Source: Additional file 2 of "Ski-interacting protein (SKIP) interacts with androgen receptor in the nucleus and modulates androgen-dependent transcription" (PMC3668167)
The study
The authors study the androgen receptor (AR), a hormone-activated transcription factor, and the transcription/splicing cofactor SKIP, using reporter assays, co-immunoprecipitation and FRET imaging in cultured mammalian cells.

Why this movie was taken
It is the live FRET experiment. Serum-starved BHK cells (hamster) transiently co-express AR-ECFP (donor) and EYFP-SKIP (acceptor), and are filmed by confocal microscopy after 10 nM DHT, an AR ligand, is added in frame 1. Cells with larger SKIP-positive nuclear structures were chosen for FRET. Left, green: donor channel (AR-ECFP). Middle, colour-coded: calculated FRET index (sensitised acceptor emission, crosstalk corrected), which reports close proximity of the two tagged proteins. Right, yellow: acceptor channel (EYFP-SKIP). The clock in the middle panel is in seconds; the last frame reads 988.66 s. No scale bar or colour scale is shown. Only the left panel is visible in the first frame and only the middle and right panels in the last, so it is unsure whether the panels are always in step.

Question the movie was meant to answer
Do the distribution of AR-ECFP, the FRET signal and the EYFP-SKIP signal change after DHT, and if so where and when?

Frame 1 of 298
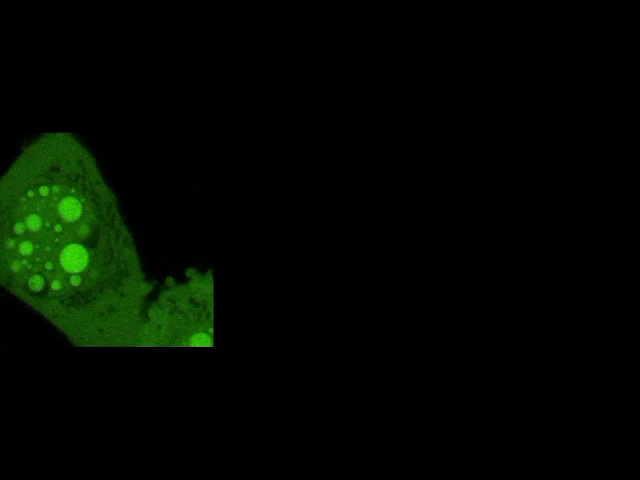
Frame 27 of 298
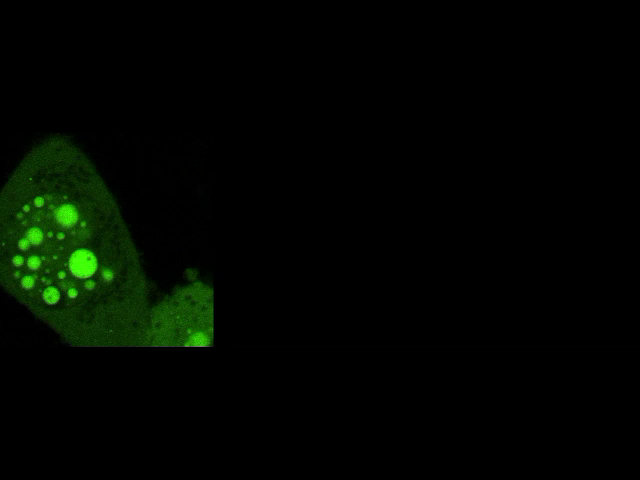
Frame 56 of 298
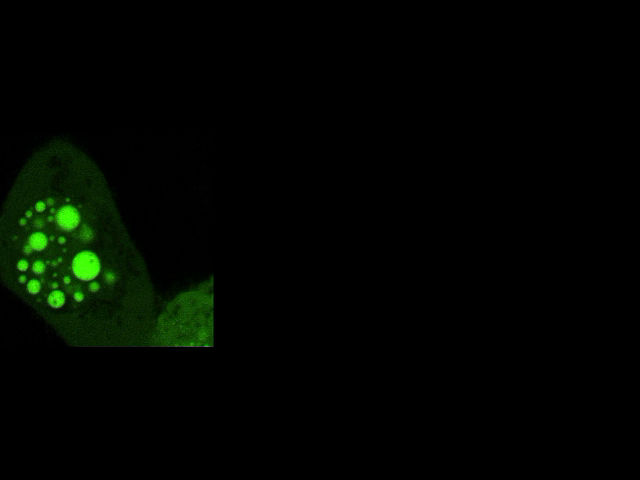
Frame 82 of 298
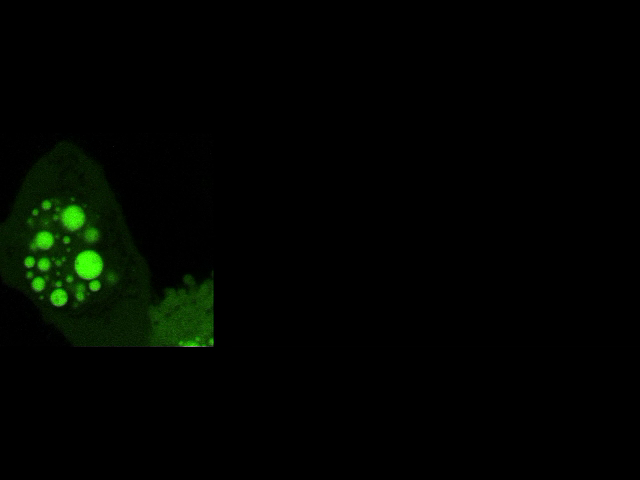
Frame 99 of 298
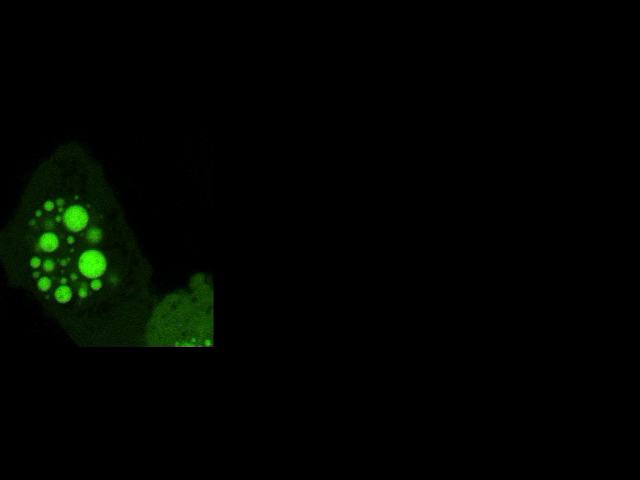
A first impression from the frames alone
Cytoplasmic and free nucleoplasmic AR drain together into the bodies, suggesting a sink rather than ordinary nuclear accumulation. Seen: at DHT addition AR-ECFP is about equally bright in cytoplasm and nucleoplasm. Both then darken over a similar period while large bodies brighten, and free nucleoplasmic AR never rises above cytoplasmic AR in an obvious way. Known: hormone-bound AR usually fills the nucleus as the cytoplasm empties. Inference: DHT, or another change after the start, may mainly raise AR's partitioning or retention in SKIP-positive bodies, so the cytoplasm empties by mass action through the nuclear pool. Faster import with even faster capture would look similar. There is no vehicle control, and the largest body is near display saturation.

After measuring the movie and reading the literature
Receptor empties from cytoplasm and nuclear fluid together
In the one cell filmed after hormone, fluorescent androgen receptor fades in the cytoplasm and in the fluid between the nuclear bodies together, but the film cannot show whether the bodies pulled it in.

The tests that would decide this claim cannot be run here: there is no vehicle, SKIP-free or import-blocked cell, no FRAP, no z-stack, and one fully filmed cell. The finding is therefore a description of 1 cell, and its mechanism is untested.

Androgen receptor usually enters the nucleus after hormone. In this cell, SKIP forms large nuclear droplets, and the first reader saw receptor fade in the cytoplasm and the nuclear fluid together, as if the droplets were a sink.

The joint fading is there. Cytoplasm falls about 69% and free nucleoplasm about 61%, with similar half-times; nucleoplasm steps down 16 times, is flat 5 times and rises once in 22 steps. If the movie's black level is set too high, as its mismatch with Fig. 5D suggests, the true falls may be nearer 47% and 44%. A neighbour with SKIP-positive structures, in the same dish and scan, loses only 17%. That argues against plain bleaching, but also against a sink working in every such cell: strong draining is 1 of 2.

Whether free receptor falls relative to cytoplasm is undecided. The uncorrected ratio is 1.28 and rises late to 1.68; haze correction reverses it.

The droplets do not clearly gain what the cytoplasm loses. Donor light ends higher in 4 of 5 droplets, by 18-34%, and lower in 1; the largest is clipped mid-film. Their in-plane sum peaks at +13% and ends at -3%, while cytoplasm loses 74% and the whole section 49%. Meanwhile EYFP-SKIP falls to 15%, which unmasks donor light. A starting FRET efficiency of 0.2 leaves a net gain in only 1 of 5 droplets, and 0.35 in none. Even the relative enrichment, 5 of 5 uncorrected, becomes 4 of 5 at the paper's 57% efficiency and 0 of 5 with the display offset added. I had earlier said it survives; it does not always. One result supports real early arrival: FRET per acceptor rises to 129 s in Fig. 5E, which acceptor loss alone would not predict.

The source paper shows this cell and plots droplet over cytoplasm as translocation; Additional file 1 holds only SKIP stills. Free nucleoplasm is not reported. Elsewhere, AR translocation and focus formation are separable, and sequestration in nuclear compartments is an established idea.

Conclusion: joint fading is seen in one cell. Import followed by capture is most likely (about 55%), net signal loss with dequenching is a serious rival (about 25%), and a retention-only sink is about 10%.

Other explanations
1. Body retention is the sole driver, import unchanged (the proposed sink). About 10%. FOR: both pools fall; with haze subtracted N/C falls. AGAINST: uncorrected N/C rises; no clear early dip; end-point body gain 1 of 5 at E=0.2 and 0 of 5 at 0.35 or above; neighbour -17%. AR translocation and hyperspeckling are separable in HeLa, with about 30-fold different EC50 (PMC2572143). Needed tests not available: vehicle, no-SKIP, import block, FRAP or photoactivation.
2. Net loss of AR-ECFP signal in this cell (donor bleaching, thinning, focus, leakage or degradation), with dequenching keeping bodies bright. About 25%. FOR: in-plane total -49%, cell area about -12%, bodies gain little. AGAINST: neighbour -17%; cytoplasm falls more than the whole cell; early FRET2/acceptor rise.
3. Display or haze artefact. About 10% as the main cause. FOR: N/C changes sign with haze correction; movie ratios do not match Fig. 5D. AGAINST: both pools still fall about 45% with the offset included. As a limit on every ratio it clearly applies.

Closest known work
Nearest: PMC3668167 (source, opened): same cell, reports cytoplasm-to-body translocation. Left as new: only the measurement that free nucleoplasm falls with cytoplasm, in 1 cell; the sink mechanism is untested.
PMC2572143 (passages opened): GFP-AR in HeLa, translocation and hyperspeckling measured as separate responses; no SKIP bodies or free-pool kinetics.
PMC9841400 (passages opened): AR-mEGFP foci form 30-60 min after DHT; drugs reduce foci with no significant effect on nuclear AR, so foci were not needed to keep AR nuclear there.
PMC7268505 (passages opened): GR foci exchange as fast as nucleoplasm by FRAP; says compartments may sequester and buffer nucleoplasmic molecules; no import test.
PMC11506798 (review passages opened): AR exchange between foci and nucleoplasm listed as an open question.
PMC10023653 (abstract excerpt only, not opened): TDP-43 aggregates sequester free nuclear TDP-43; same idea, different protein.

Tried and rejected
Cannot be run from this material: vehicle, no SKIP, import block, FRAP/photoactivation, unclipped z-stack, donor without acceptor.
Uniform photobleaching as the main cause: less likely, since the neighbour loses 17%; but that cell is blebbing, moving and partly out of field. 
First nucleoplasm mask merged bodies late (a check overlay); replaced in a check. 
Lateral glare: acceptor light just outside the nucleus reads zero; haze from bodies above or below remains untested. 
Fully haze-corrected N/C of 0.12 is a bound, not a value: it treats all nucleoplasmic SKIP as haze. 
My earlier claim that relative body enrichment survives a generous dequenching allowance did not hold: 4 of 5 bodies at E=0.57, and 0 of 5 when the display offset is added; withdrawn. 
Body brightness as AR amount: rejected because of clipping and acceptor loss. 
Acceptor timing is uncertain by about one step because its first frames overlap a stuck white middle panel. 
Searches found no direct retention-versus-import test for AR and SKIP; they cover titles and abstracts of open papers only.

